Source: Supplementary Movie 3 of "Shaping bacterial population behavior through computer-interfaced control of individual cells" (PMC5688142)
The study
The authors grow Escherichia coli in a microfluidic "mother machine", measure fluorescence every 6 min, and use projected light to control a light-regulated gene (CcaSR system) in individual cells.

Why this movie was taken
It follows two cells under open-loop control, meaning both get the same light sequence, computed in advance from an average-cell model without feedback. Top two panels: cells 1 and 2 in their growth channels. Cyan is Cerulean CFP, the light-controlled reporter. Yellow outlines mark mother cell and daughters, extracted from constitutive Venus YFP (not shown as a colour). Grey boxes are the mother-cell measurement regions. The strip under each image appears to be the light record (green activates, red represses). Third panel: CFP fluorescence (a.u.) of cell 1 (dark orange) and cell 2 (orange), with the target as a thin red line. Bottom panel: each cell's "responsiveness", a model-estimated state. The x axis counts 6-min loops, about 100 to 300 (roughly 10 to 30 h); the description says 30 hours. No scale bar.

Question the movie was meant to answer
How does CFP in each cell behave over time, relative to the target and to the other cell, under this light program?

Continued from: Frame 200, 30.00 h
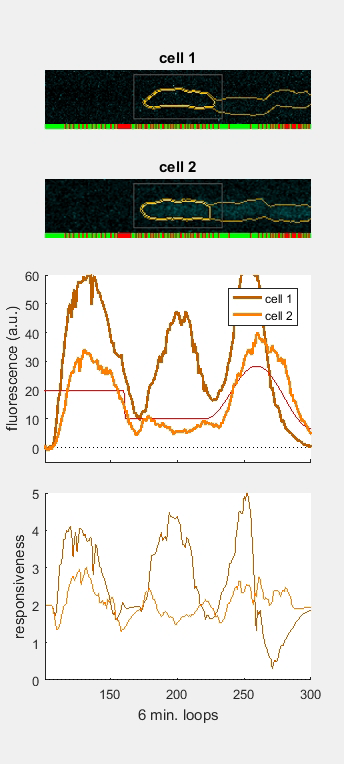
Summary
In this system, green light activates CcaS–CcaR and drives Cerulean synthesis, red reverses it, and growth dilutes the reporter. Both mothers doubled in roughly 40 min for most of the movie, and divisions caused no consistent steps in CFP. After about 40 min of expression delay, both lineages switched on, overshooting the target of 20 and peaking by 13–14 h near 60 or more (cell 1) and 34 (cell 2). Both then declined. Sustained red sped washout to about 10 and 5 near 17.1 h, roughly at the dilution rate. Under resumed pulses, cell 1 alone surged to 47 at 20.0 h and fell again, while cell 2 stayed at 5–11. Near-continuous green from about 23 h raised both: cell 1 left the scale from about 24.8 to 25.9 h, and cell 2 reached 40. Cell 1 then nearly stopped synthesis, falling below cell 2 near 26.6 h. By 30.0 h, red-weighted light left about 0 and 5. Late on, both mothers grew longer before dividing, cell 1's to about twice her early division length at 29.4 h, with little loss of growth rate.

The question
Under the same light, CFP in both cells roughly follows the program's rises and falls, but neither cell reliably holds the target. Cell 1 reaches three, then nearly five times the target, exceeds twice it again, then drops below it. Cell 2 stays closer, yet overshoots early and late and sits below target for much of 17–24 h. The cells differ up to about eightfold near 20 h, then swap order. The movie answers clearly for these two cells; 13.00, 16.70, 25.70 and 30.00 h show it best. Clipping hides cell 1's peaks, and without a feedback comparison or more cells here, the benefit of control and typical spread remain untested. The open-loop cell in Supplementary Movie 2, following the same target under a similar light record, also overshoots early but shows no surge near 20 h, so that surge looks specific to cell 1.

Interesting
First, cell 1's synthesis capacity rises and falls over several hours, peaking near 13, 20 and 25 h; around the 20 h surge the light stays near half green, so it has no obvious light cause. Slow drift in CcaS, CcaR, chromophore or plasmid copies could explain it; in other CcaSR work, read-through within the CcaS–CcaR plasmid has been suggested to give positive feedback (PMC5007438), which could amplify such drift if present here. I am fairly confident of the drift, not its source. Tagged CcaS/CcaR and a second constitutive reporter on the same plasmid would separate these.

Second, after some divisions a sister's branch stays bright while cell 1's mother dims (20.6–21.7 and 25.1–26.9 h). At the 20.6 h division the sisters start about equally bright and then diverge, suggesting unequal inheritance of synthesis capacity rather than of CFP. Confidence is moderate: saturation and few divisions limit it. Tracking many sister pairs with labelled plasmids, unsaturated, would test it.

Third, after about 26 h cell 1's mother loses CFP at nearly the dilution rate despite substantial green, and her visible descendants dim too. This could be a heritable low-output state, perhaps plasmid loss. I am fairly confident synthesis collapsed, unsure whether permanently; prolonged green followed by plasmid genotyping would tell. Her late division overlaps this collapse, but cell 2 lengthens too while still making CFP, and mothers in Supplementary Movie 2 lengthen and later return to short lengths, so the lengthening probably does not cause the collapse.

